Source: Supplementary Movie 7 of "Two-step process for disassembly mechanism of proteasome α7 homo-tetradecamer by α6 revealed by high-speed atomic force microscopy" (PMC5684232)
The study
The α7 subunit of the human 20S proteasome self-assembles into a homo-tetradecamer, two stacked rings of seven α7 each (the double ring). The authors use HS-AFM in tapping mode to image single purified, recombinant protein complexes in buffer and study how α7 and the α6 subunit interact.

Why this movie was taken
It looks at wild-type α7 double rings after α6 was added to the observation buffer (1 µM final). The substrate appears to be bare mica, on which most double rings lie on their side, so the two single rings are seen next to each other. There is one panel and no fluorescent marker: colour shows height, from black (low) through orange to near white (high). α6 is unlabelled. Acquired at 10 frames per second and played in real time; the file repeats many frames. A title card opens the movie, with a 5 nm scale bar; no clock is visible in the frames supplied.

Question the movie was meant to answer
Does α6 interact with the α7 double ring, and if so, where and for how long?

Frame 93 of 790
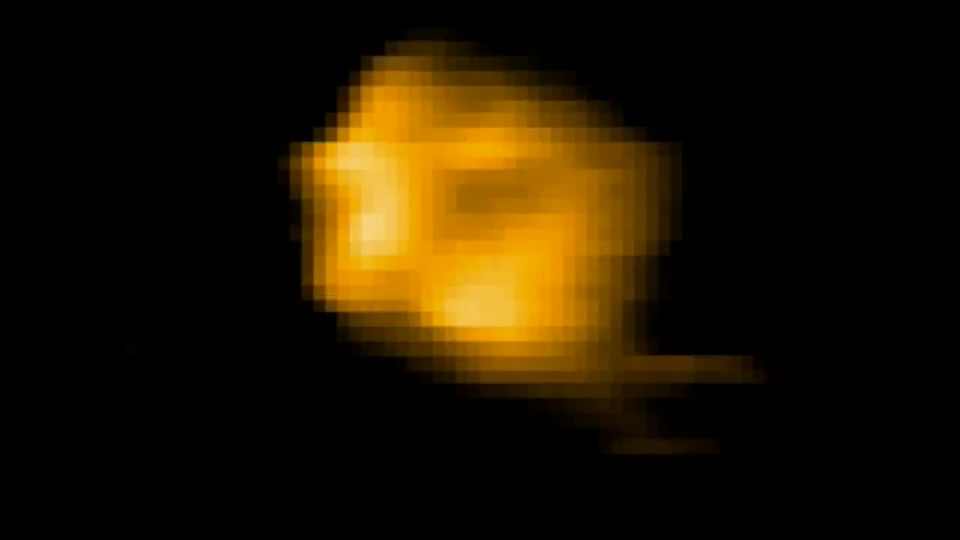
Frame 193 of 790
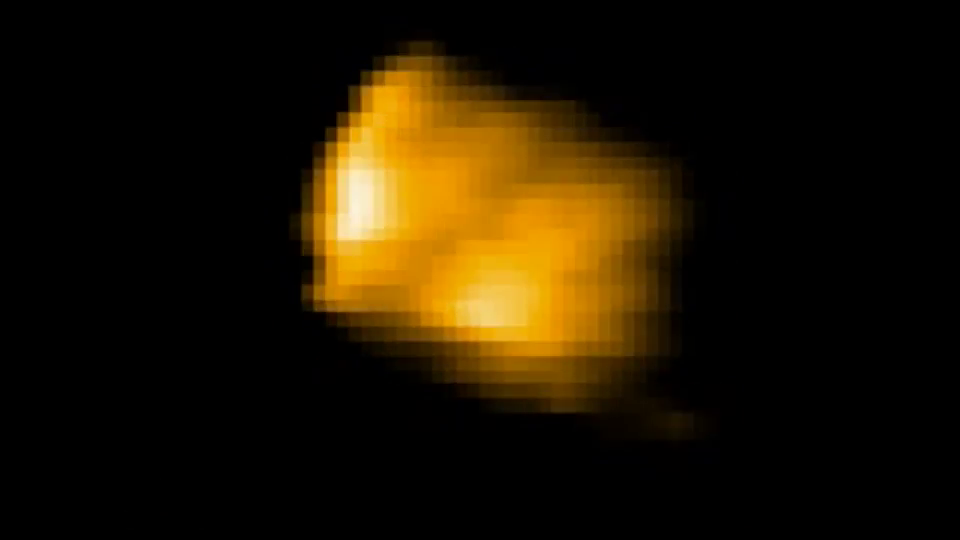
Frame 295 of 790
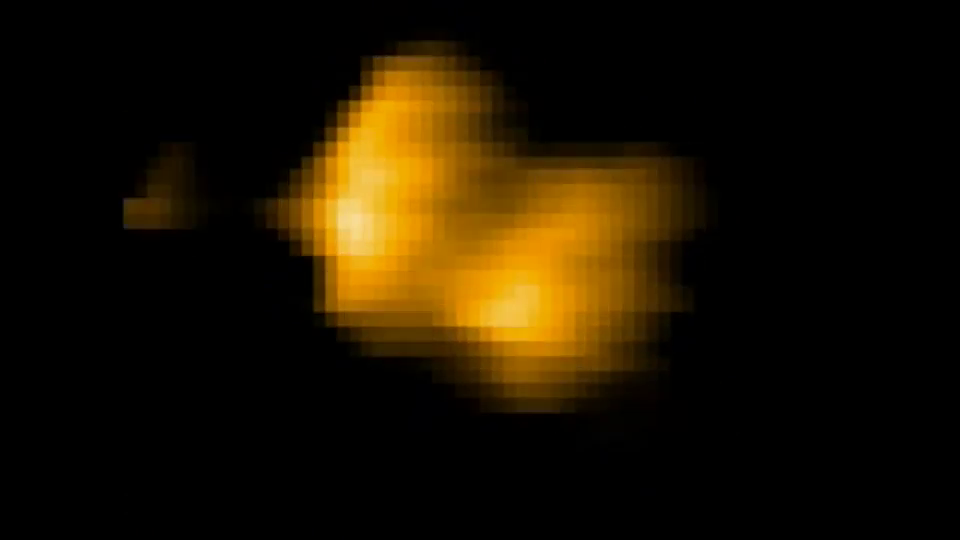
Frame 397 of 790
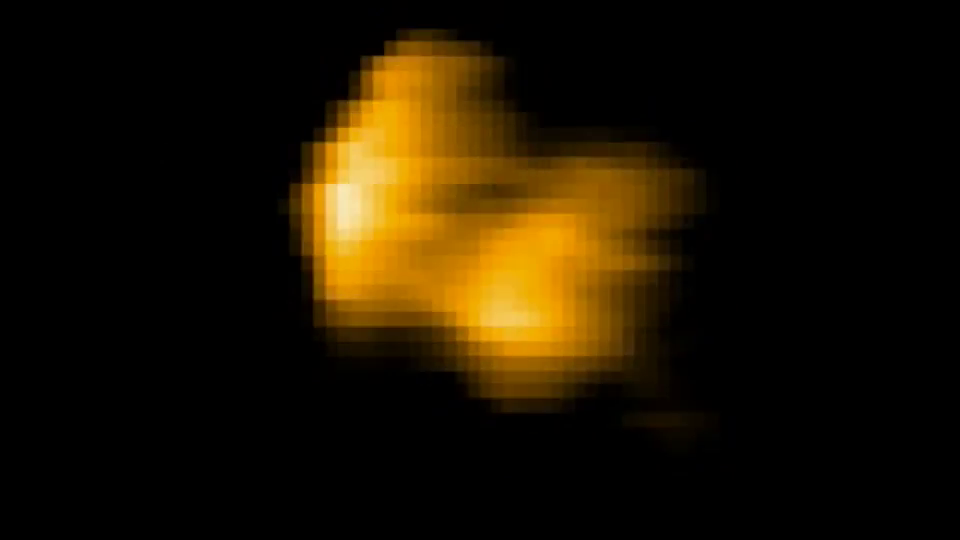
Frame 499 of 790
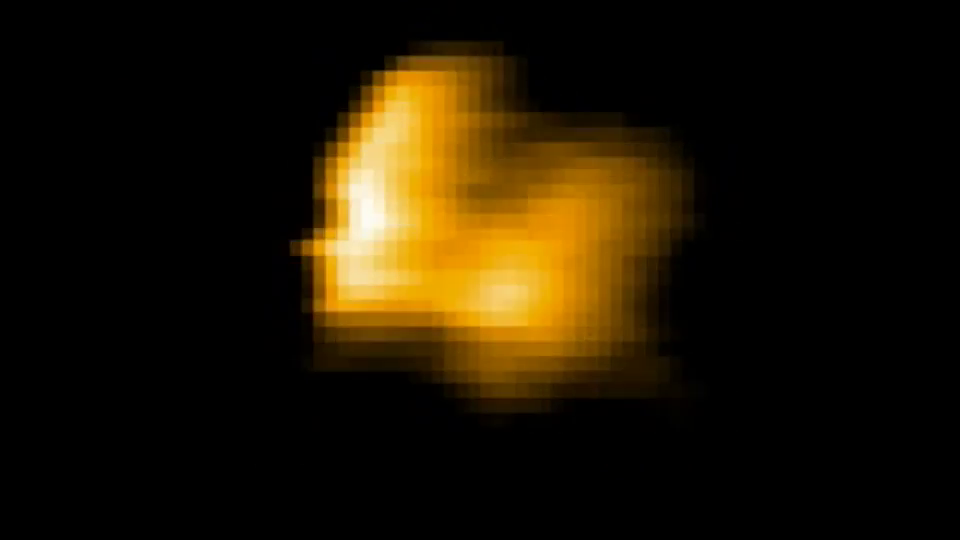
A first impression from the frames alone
The slanted, junction-filled α7 arrangement at 711 resembles one already present at 91–113, so it may be a recurring conformer rather than an α6-wedged state. Seen: at 91 and especially 113 the taller ring's crest is slanted, its tallest point lies near the junction, the space beside the other ring's peak is nearly at rim height, and both peaks end sharply at about the same scan line. Frames 711 and partly 766 share this slanted crest and sharp lower border, about 20 s later. My notes treated 711 as a new rearrangement and guessed at an α6 wedge. The early match suggests α7 switches between an upright open-V pose and a slanted compact pose that exists before the interface loosens. The match is not exact: at 113 the mouth is open, at 711 it is more filled. That difference could be the part worth assigning to α6. Inference: some apparent filling is a ring conformer.

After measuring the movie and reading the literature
Two proteasome rings line up the same way twice
In one molecule, 6 of 237 images, in two bursts of about 0.3 seconds and 20 seconds apart, show the two stacked α7 rings leaning and lining up in nearly the same way; ring movement can largely account for the filled look of the second burst, but the movie cannot exclude bound α6.

The test that would decide this, the same molecule before α6, cannot be run: α6 was in the buffer throughout. What follows concerns one molecule, 237 images.

The recurrence is real but rare: 6 of 237 images, in two visits of three scans (105, 109, 111; 709, 711, 715). Outside its own burst, 711's nearest images are 109, 111 and 105, 20 s earlier, and no other three-image run among 220 fits it better. Frames 91 and 766 are only loosely similar.

What is seen is a change in how the rings line up. Normally the right ring's lower end lies 1.9 nm below the left's; in the visits, 0.6 nm. Turning the whole particle does not reproduce it (81% of misfit remains; affine 18%). Drift within a scan explains about half, so a tip contribution is possible, though the pose holds over three scans.

Several results go against the first reader. There is no discrete switch: slant and offset are continuous, and outside the six they do not co-vary. Peak spacing differs: 4.3-4.8 nm at the first visit, 5.6-6.6 nm at the second. The proposed extra filling at 711 is absent.

Does 711 need α6? Its blob over the local median, 1816 units, drops to 36 against the 105-111 mean. Controls limit what that means. Added lumps of 200 units or more were seen in 5 of 5 positions, but 100 units in only 2 of 5. Unrelated templates do as well in 5.5% of cases. Of 27 blob-bearing images 8 vanish against the template, five of them neither in the pose nor used to build it. So a strong extra lump at 711, relative to 105-111, is unlikely; a weak one, or α6 in both visits, is not excluded. Mouth-filling images 93 and 115 bracket the first visit, so it is not an α6-free reference.

The best account is ring wobble and sliding reaching a level-ended pose. Its cause and any α6 role are untested, and none of four other movies gave a valid comparison.

The source paper reports wobble and spacing and arrows α6 in the cleft, without registry (Figs 1, 2 and 4). The nearest paper opened, cryo-EM without α6, found symmetric, 11-Å dislocated and 40-degree open double rings. What is left as new is the timed return in one molecule. Imaging one double ring before and after α6, with ring pose fitted to each image, would settle it.

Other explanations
1. α6 in both visits holding the rings level (about 15%). For: mouth-filling images 93 and 115 bracket the first visit; 585/589 also have small offset (0.66, 0.57 nm); slightly more cleft height in the first visit. It would cancel in the subtraction. Against: no separate lump seen. Not excluded.
2. α6 wedged at 711 only (about 10%). For: 1816-unit blob over the local median. Against: gone against 105-111; a strong lump (200 units or more) would have been seen. A weak one is not excluded.
3. Scan artefact or tip push (about 15%). For: lower border follows a scan line; a drift model leaves 45% of misfit at 105-111 and 53% at 711. Against: three scans in a row, registration sd 0.2 nm, affine better (18%, 31%). A real slide pushed by the tip would look the same.
4. Two discrete conformers: not supported.

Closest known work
Nearest: PMC8123668 (opened), cryo-EM of the α7 double ring without α6: symmetric 23%, dislocated 62% (11 Å offset), open 5% (about 40 deg); the authors propose sliding and opening. Same: ring offsets of about 1 nm and clam-like opening. Differs: frozen ensemble, no time course. Left as new: one molecule returning twice to a level-ended pose with its duration.
PMC5684232 (source, opened): wobble and spacing, not registry.
PMC6539845 (passages opened): native MS of 14 α7 plus one α4 or α6; no pose.
PMC4677347 (passages opened): proposed allosteric interface change; no α6-bound tetradecamer detected.

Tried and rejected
Discrete classes by mixture fits. Rigid rotation or within-scan drift as sole cause. Dim tail as a mica reference: too faint. A check stopped with an error and was redone as a check. Movie 5 lateral offset as control: no time correlation. Ridge-line angles: unstable between images. A general link between slant and end offset: none outside the six. The template residual as a specific test for α6: too permissive. The claim that ring motion alone fills clefts in general: withdrawn to this molecule.

